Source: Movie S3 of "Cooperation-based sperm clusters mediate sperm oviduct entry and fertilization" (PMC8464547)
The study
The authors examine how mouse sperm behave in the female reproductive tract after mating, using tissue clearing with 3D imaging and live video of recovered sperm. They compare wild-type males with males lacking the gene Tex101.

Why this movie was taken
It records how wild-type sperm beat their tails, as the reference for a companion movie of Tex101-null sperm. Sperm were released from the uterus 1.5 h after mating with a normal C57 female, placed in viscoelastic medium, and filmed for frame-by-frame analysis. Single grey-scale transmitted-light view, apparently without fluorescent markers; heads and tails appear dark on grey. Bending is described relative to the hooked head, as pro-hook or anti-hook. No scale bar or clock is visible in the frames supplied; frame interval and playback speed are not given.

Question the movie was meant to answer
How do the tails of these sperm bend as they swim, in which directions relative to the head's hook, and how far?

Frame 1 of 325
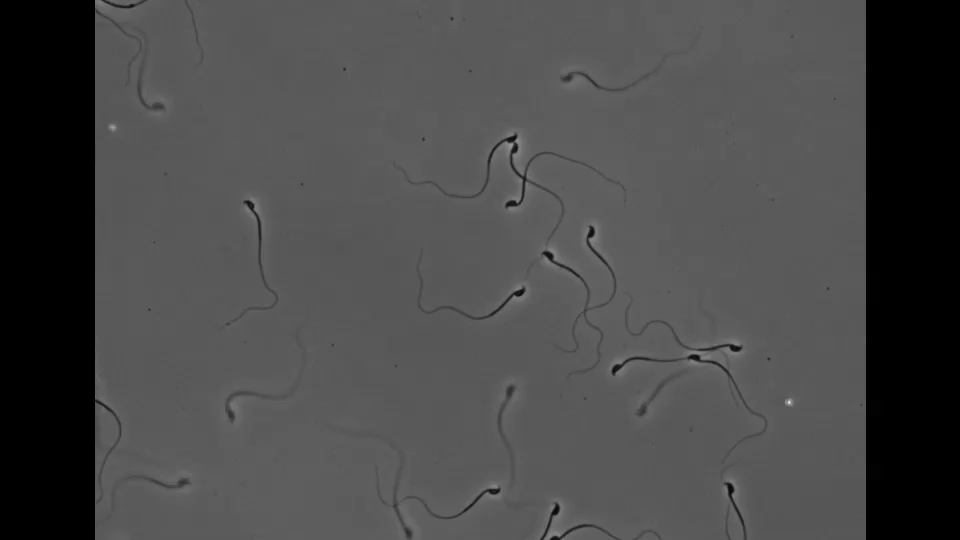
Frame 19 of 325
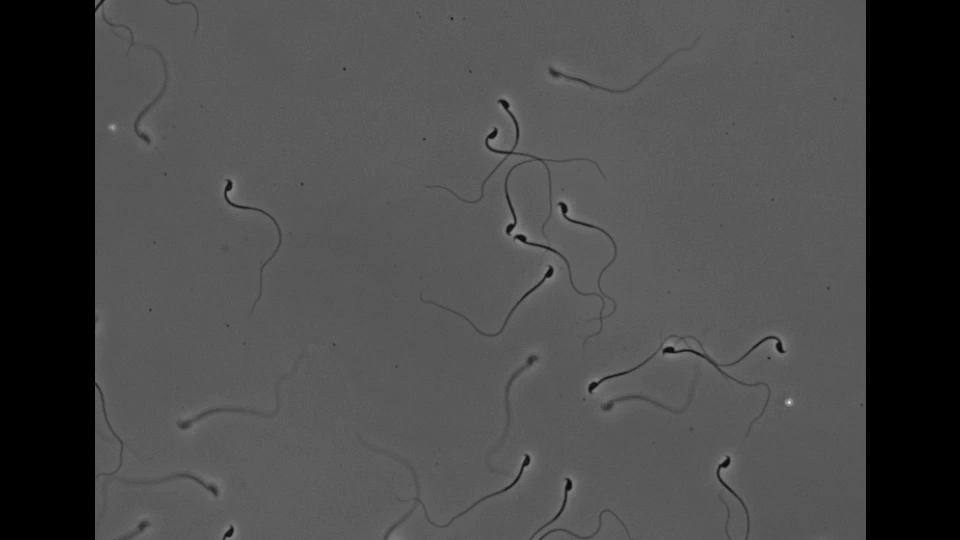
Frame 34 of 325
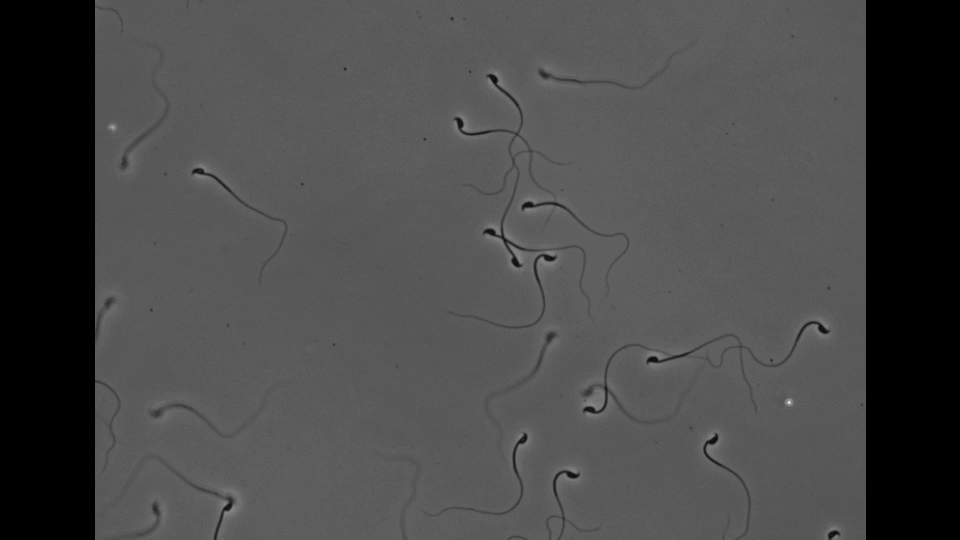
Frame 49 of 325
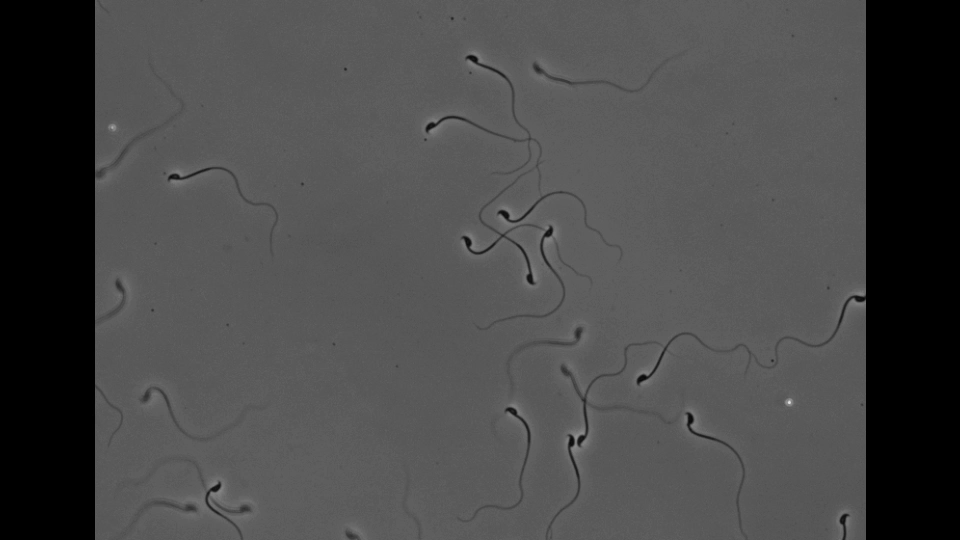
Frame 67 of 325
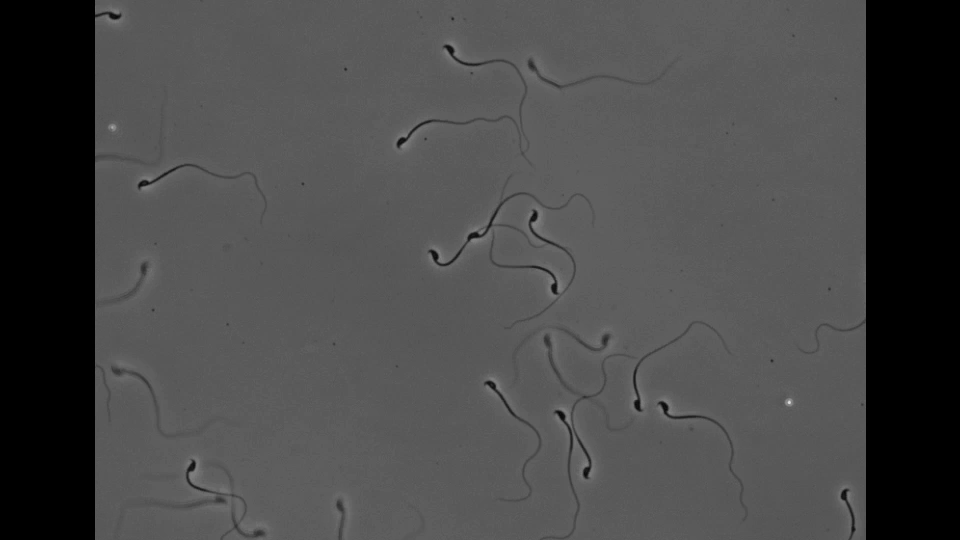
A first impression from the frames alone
In-focus and blurred sperm form two mirror-image populations, which could reflect one cheek preference at two opposite walls. The in-focus cells that can be followed circle anticlockwise with hooks on the left of their heading, while well-swimming blurred cells circle clockwise with hooks on the other side. The notes suggested the blurred cells lie other cheek down. If the two groups instead sit at the floor and ceiling of the chamber, the mirror image means the same cheek faces the nearest wall in both. One chiral preference would then explain the uniformity, which random settling on either cheek would not readily give. Mouse sperm heads are asymmetric and other work links cheek to circling sense, but two walls are only my inference.

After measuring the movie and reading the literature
Mouse sperm split into two mirror-image layers
In one movie of mouse sperm, 21 of 22 sharply focused cells circled anticlockwise (23 of 24 with the head hook on the left), while all 12 scored blurred cells circled clockwise (13 of 14 with the hook on the right), as expected, though not proven, if each cell keeps the same side of its head towards its nearest wall.

First, what could not be tested: neither movie gives chamber depth, refocusing or image mirroring. The second wall, and the cheek facing it, are therefore inferred.

Mouse sperm have a flattened, hooked head, so a cell lying flat shows one cheek to the glass, and a non-rolling cell tends to circle. The claim was that sharp and blurred sperm in this wild-type movie form mirror-image populations, possibly at two opposite walls.

The mirror-image populations are there. After removing repeated frames I tracked heads and measured turning and focus. Cells fall into two focus classes; after removing duplicated tracks, 21 of 22 sharp cells circle anticlockwise and 12 of 12 blurred cells clockwise. Tail-aligned average heads show the hook on the left in 23 of 24 sharp cells and on the right in 13 of 14 blurred cells, one undecided. Margins on blurred heads are small, and one blurred cell does not circle.

In the companion movie, probably Tex101-null, hook side repeats in 64 of 64 sharp and 61 of 62 blurred track fragments. Circling is looser: 9 of 64 sharp and 11 of 62 blurred fragments turn the other way. I cannot say whether that is biology, crossings or tracking error. The cluster movies could not be used (MOESM7 unscored).

Part of this is known. Right-cheek-down mouse sperm circle anticlockwise and left-cheek-down clockwise, without exception in more than 50 cells. That rule does not say why each layer should hold almost one cheek only. Two walls would explain it: opposite cheeks down at floor and ceiling means the same cheek towards each wall. Holography hints at a cause, since a path moved down while right-cheek-down and up after the roll; extending this to non-rolling cells is inference. Some blurred sperm in the companion movie beat with almost fixed heads, as if stuck to a surface at that depth. I put two walls with one cheek preference at 0.65, and a second layer just above the same surface at 0.2.

One cell cuts against the simple rule. Sharp track 21 is hook-right yet circles anticlockwise. Cheek is not uniform in its layer, and cheek did not predict its circling. One cell cannot show what sets circling instead.

The source paper reports bending symmetry and angles, not circling, cheek or layer. The nearest opened paper is PMC4354980; what is left as new is the sorting of hook side by layer. Woolley 2003 could not be opened, so I call it a new case of a known kind.

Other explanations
1. Blurred cells sit just above the same surface, other cheek down (about 0.2). For: depth not measured. Against: no intermediate sharpness in the main movie, broader midpieces, blurred sperm with near-fixed heads in MOESM5. Not excluded.

2. Random cheek choice with chance imbalance (<0.02). Against: 23/1 vs 1/13, p = 3e-8, and repeat in MOESM5.

3. Defocus makes the hook look reversed (about 0.02). Defocus does not mirror an image, and circling, measured without head shape, also reverses. No refocus control exists.

4. Circling sense is set by wall and flagellar chirality rather than by cheek (about 0.2; compatible with two walls). For: cell 21 has the other hook side but circles with its layer (n = 1). Against: published rule without exception.

5. Cheek-dependent drift up or down versus true contact preference: both give the main picture. Untested; this movie cannot separate them.

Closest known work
Nearest opened: PMC4354980 (Babcock 2014; passages). Same: non-rolling mouse sperm circle anticlockwise right-cheek-down and clockwise left-cheek-down, >50 cells. Differs: cells in 20 um chambers with about 14 um depth of field were imaged regardless of height; no sorting of cheek by wall in the passages read.

PMC6023239 (2018 holography; passages). Same: restates the rule and links cheek to upward or downward z motion within roll cycles. Differs: no floor and ceiling populations of opposite hook side in the passages read.

PMC9502204 (2022; passages): restates the cheek-circling rule.
PMC8387022 (bovine 2021; passage search): infrequent rolling switches circling sense; rolling is suppressed in viscoelastic medium.

Left as new: near-complete sorting of hook side by focal layer. Woolley 2003, 'Motility of spermatozoa at surfaces' (cited), was not opened and is the likeliest place for a prior report.

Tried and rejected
- Whole-track turning as the only measure: tracks 10 and 15 swapped between layers at a crossing, so track 15 nets +23 degrees; windows with a sharpness-stability filter were used instead.
- Raw 24/25 sharp circling count: includes two midpiece-bead tracks and the swap; corrected to 21/22.
- Head-centroid asymmetry as hook score: on blurred heads it gave mixed signs (four of 15 negative, two zero); replaced by template against mirror.
- MOESM5 windows without head filtering: sharp 164 anticlockwise, 13 clockwise of 194; blurred 102 clockwise, 43 anticlockwise of 164. Mid-sharpness tracks look like midpieces and were excluded in a check, but 11 of 62 blurred fragments still turn anticlockwise.
- Fisher p = 1e-35 in MOESM5: not relied on; fragments are not independent.
- MOESM5 beat periods: too scattered.
- Absolute depth from blur: optics unknown.
- Sharp clockwise MOESM5 tracks 0, 2, 32 stay hook-left; not explained.

